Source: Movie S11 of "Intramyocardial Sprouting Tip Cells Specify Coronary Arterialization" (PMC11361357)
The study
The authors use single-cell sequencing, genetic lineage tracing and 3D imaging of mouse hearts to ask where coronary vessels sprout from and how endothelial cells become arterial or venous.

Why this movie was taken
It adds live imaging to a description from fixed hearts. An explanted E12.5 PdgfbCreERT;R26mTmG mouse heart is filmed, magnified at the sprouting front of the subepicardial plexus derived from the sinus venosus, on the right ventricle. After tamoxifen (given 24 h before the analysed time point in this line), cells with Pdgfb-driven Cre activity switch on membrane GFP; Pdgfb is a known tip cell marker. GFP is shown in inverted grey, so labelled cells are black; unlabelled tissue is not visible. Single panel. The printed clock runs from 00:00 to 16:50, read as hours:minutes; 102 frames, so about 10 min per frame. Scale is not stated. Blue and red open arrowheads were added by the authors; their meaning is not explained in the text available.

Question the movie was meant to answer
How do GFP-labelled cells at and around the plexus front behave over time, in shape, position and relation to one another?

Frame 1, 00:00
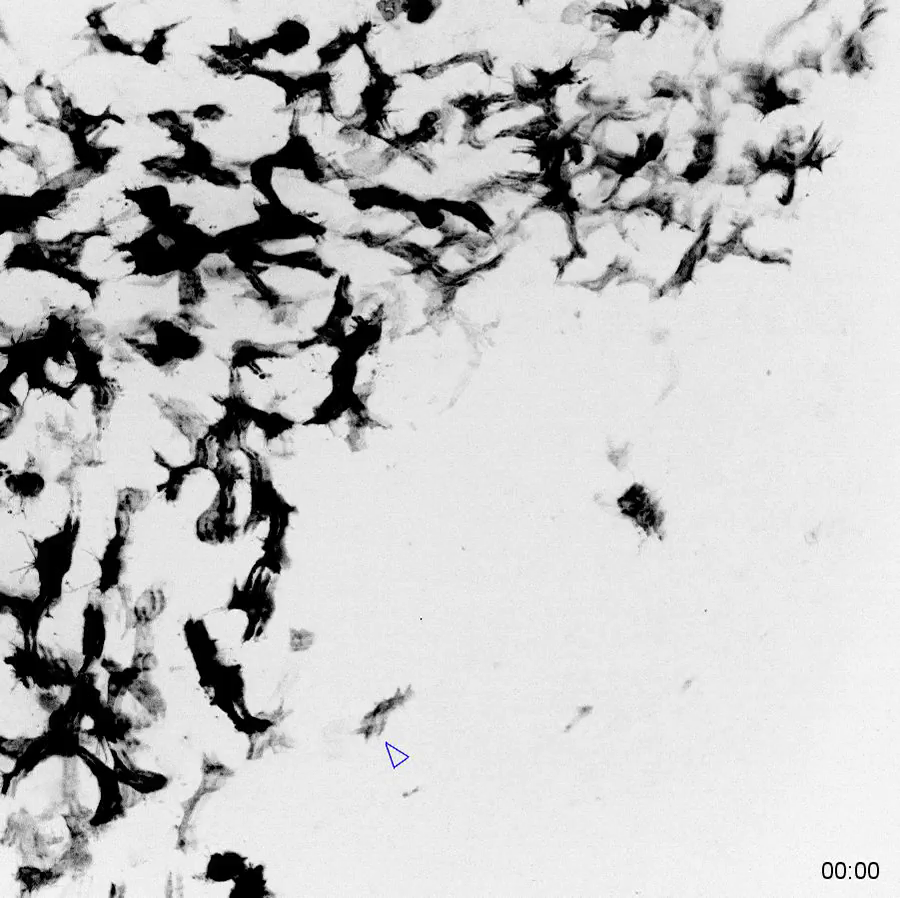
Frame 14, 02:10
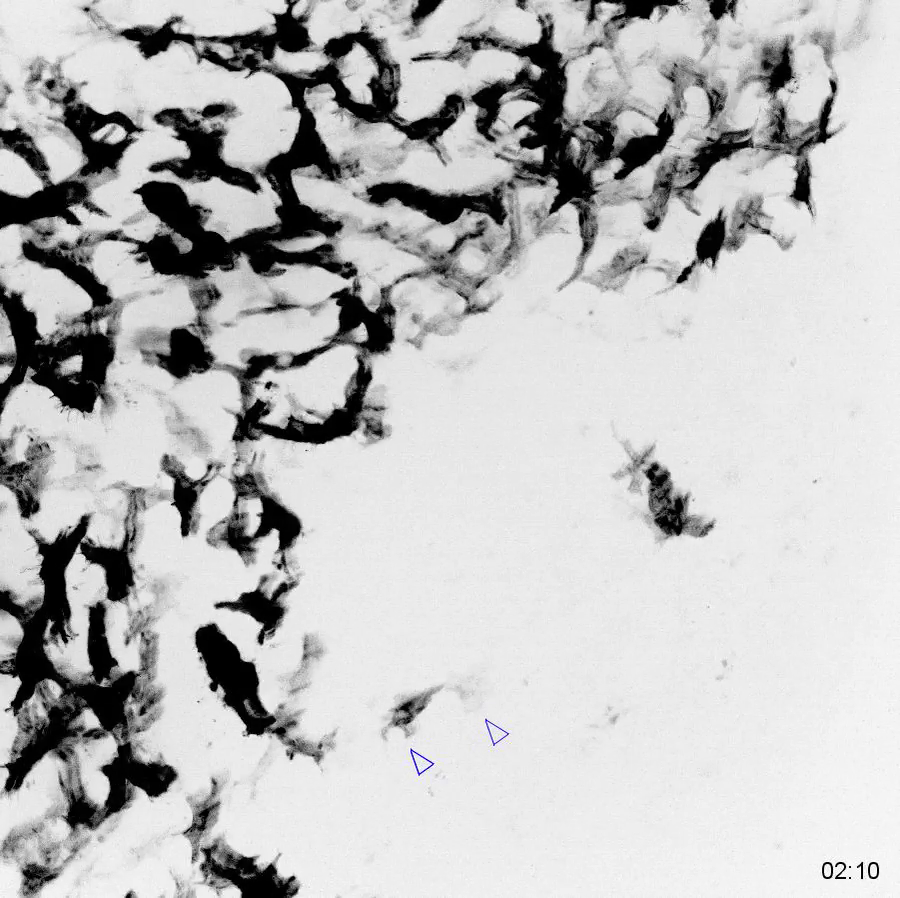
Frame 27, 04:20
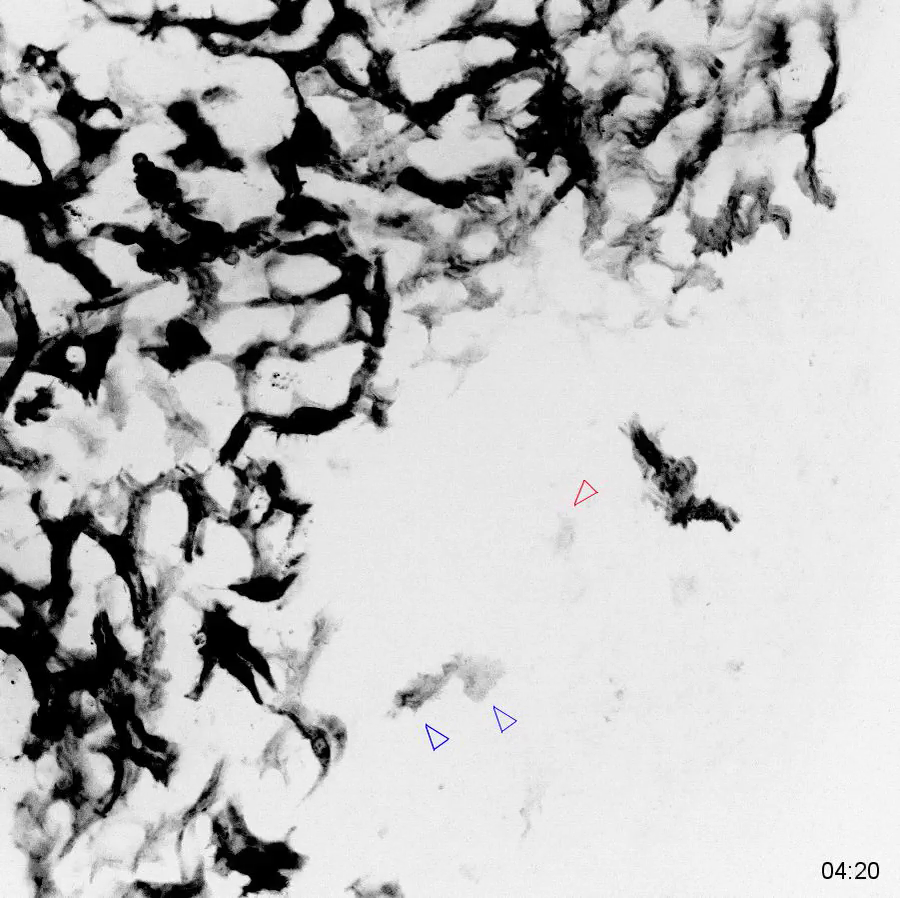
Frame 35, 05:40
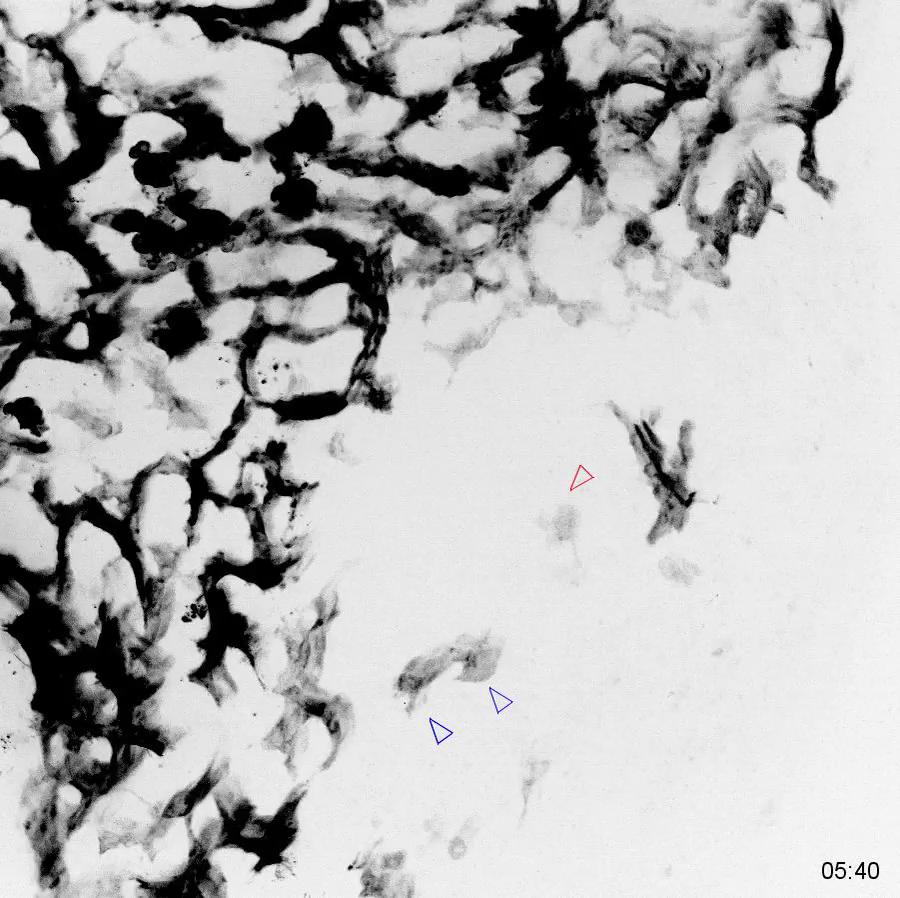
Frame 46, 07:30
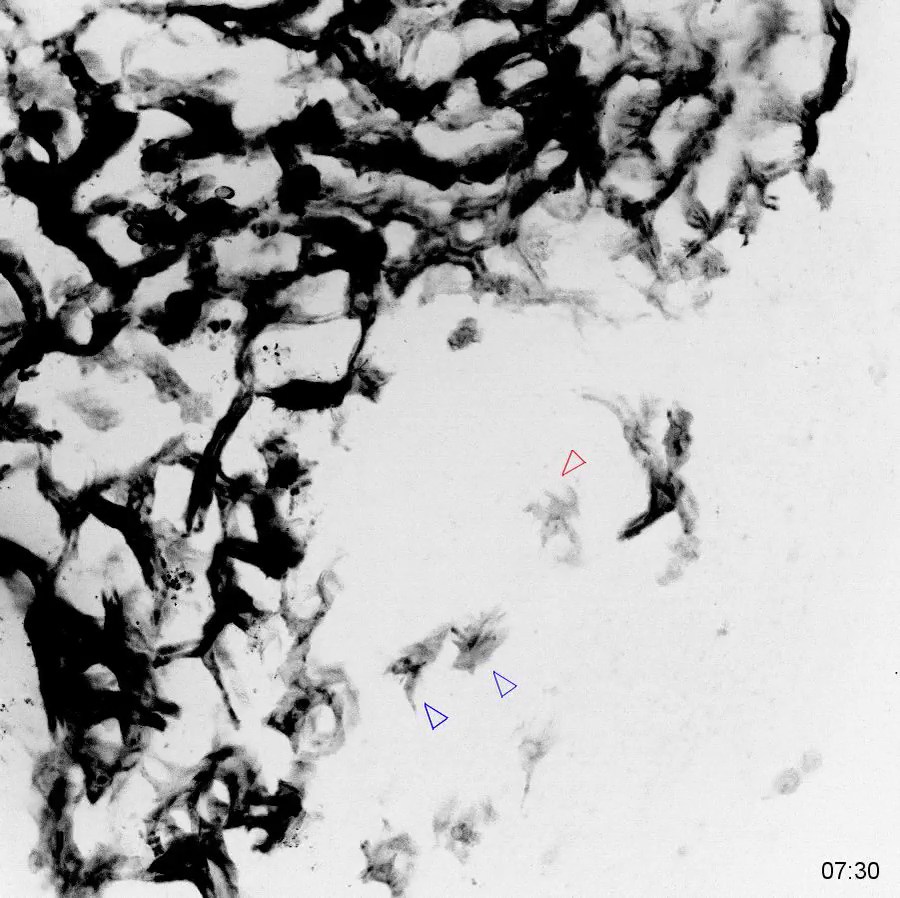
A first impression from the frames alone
GFP-positive cells appear in place across the avascular area, increasing from a few to a scattered field. Seen: a few labelled cells lie ahead at 00:00 and many more by 13:00-16:50. They usually appear as faint patches that gain signal where they are, and none is seen leaving the plexus. Known: Pdgfb-driven Cre marks endothelium, and membrane GFP takes hours to accumulate after recombination. Inference: endothelial cells or precursors may already be spread ahead of the labelled front, either as an independent source such as endocardial or blood-island-like cells, or as earlier emigrants that only now show GFP. This would make the front a zone of capture as well as outgrowth.

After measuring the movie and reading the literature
Separate vessel cells light up beyond growing front
In one cultured mouse embryo heart, 14 of 23 newly detected labelled objects first show up away from the growing coronary network and usually brighten roughly where they are; the authors already report such cells as sprouts from the heart's inner lining, and this movie alone cannot show where they come from.

What this movie cannot test comes first: it has no second colour, depth stack or lineage marker, so the origin of the cells is not shown in it. It is also a single heart.

What is seen is narrower than the first reader wrote. Of 23 labelled objects that first appear after the start and last at least 12 frames, 14 begin isolated, 4 cross the field edge, 4 begin at the plexus-side border and 1 begins close to another. Three of the 14 start near the bottom edge, on tissue that was probably at or outside the first view. Ten of the 14 brighten at least 1.5-fold, three barely, one not at all; 13 stay within 60 pixels of where tissue drift predicts. In a window that follows the tissue, objects rise from 3 to 11-12. So "appear in place" holds for most isolated objects, but "increasing" is inflated by a 180-pixel slide of the tissue. Outgrowth cannot be excluded for the 4 border tracks.

Why they brighten is inference. The plexus darkens over the same hours while an unlabelled corner does not, as expected if label is still building up. The distant pair was dim but already sharp when first seen; simulated blur would have lowered its sharpness measure clearly, while dimming would not. The stellate cell also does not sharpen. The red-marked cell does, which fits movement into focus. Both causes probably act. The driver's own EGFP could add signal. Several distant objects end rounded or blebbed, perhaps stressed; no death marker is available.

For origin, fixed hearts help. Separate labelled cells lie beyond the front in 2 of 4 movies opened, at E11.5 and E13.5. The matching E12.5 heart shows few, which speaks against a dense scattered field at that stage. The authors' segmented images place cells near the front in the endocardium. I put an endocardial source for most isolated objects at about 0.7. Earlier emigrants and blood-island cells remain possible; the latter lie mainly in the sulci.

The source paper already states the main conclusion: Pdgfb-expressing cells emerge from endocardium as separate sprouts, then join the plexus, citing this movie. Figure S6's legend explains the arrowheads; its images could not be opened. Endocardial explants point the same way. What is left as new is technical: the counts, and the warning that label build-up and drift prevent reading this as a rate of cell arrival.

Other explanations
(1) Cells already GFP-positive move into the imaged depth: about 0.3 as the main cause of visibility. For: red-marked cell sharpens; tissue slides and plexus regions move unequally. Against: far pair and stellate cell do not sharpen. Compatible with an endocardial source.
(2) Entry from outside the field: 4 of 23 later tracks enter at the edge and 3 of the 14 isolated ones are ambiguous. Certain contributor; under 0.05 as the whole explanation.
(3) Earlier emigrants from the sinus venosus plexus that gain GFP late: about 0.15. For: Pdgfb-Cre does not separate lineages; unlabelled movement is invisible; 4 of 23 tracks begin at the plexus-side border. Against: authors' fixed 3D images place cells near the front in endocardium.
(4) Blood-island or scattered subepicardial progenitors: about 0.08. For: present at E11.5-14, blood islands join forming vessels. Against: blood islands lie mainly in interventricular sulci; no marker here.
(5) Culture stress: about 0.6 for several late rounded objects (inference, no death marker). Does not explain stellate, process-bearing cells at frames 34-64.
(6) Display scaling or noise: under 0.03 (corner flat; sign-flip control).

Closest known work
PMC11361357 (source, opened): nearest; same cells, same movie, same conclusion of a separate endocardial source that joins the plexus. Left as new: only the object counts and the caveats on label build-up, drift and rounding. PMC3722158 (opened): GFP-tagged endocardial lineage sprouts from E11.5 ventricle explants, less at E12.5; 6-day Matrigel culture with Vegf, no time-lapse of a front. PMC4298664 (opened): blood islands and scattered progenitors at E11.5-14, blood islands fusing with forming vessels; fixed tissue, other markers, mainly sulci. PMC4305311 (search abstract only, not opened): endocardial tip cells in human embryos, fixed tissue.

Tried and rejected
Fixed-frame counts as a measure of new cells: rejected, tissue slides into view. Uniform display gain: rejected. Splice at 76-77: rejected. Coming into focus as sole cause: the gradient measure was validated with simulated blur and dimming and rejects it for the far pair; it does not reject it for the red-marked cell. Hidden precursors at frame 1: none in stretched medians. "None leaves the plexus" as an absolute: not kept, because 4 of 23 later tracks begin at the plexus-side border and unlabelled movement is invisible. First drift script failed, redone. Searches for driver-EGFP and mTmG onset timing gave no direct test.

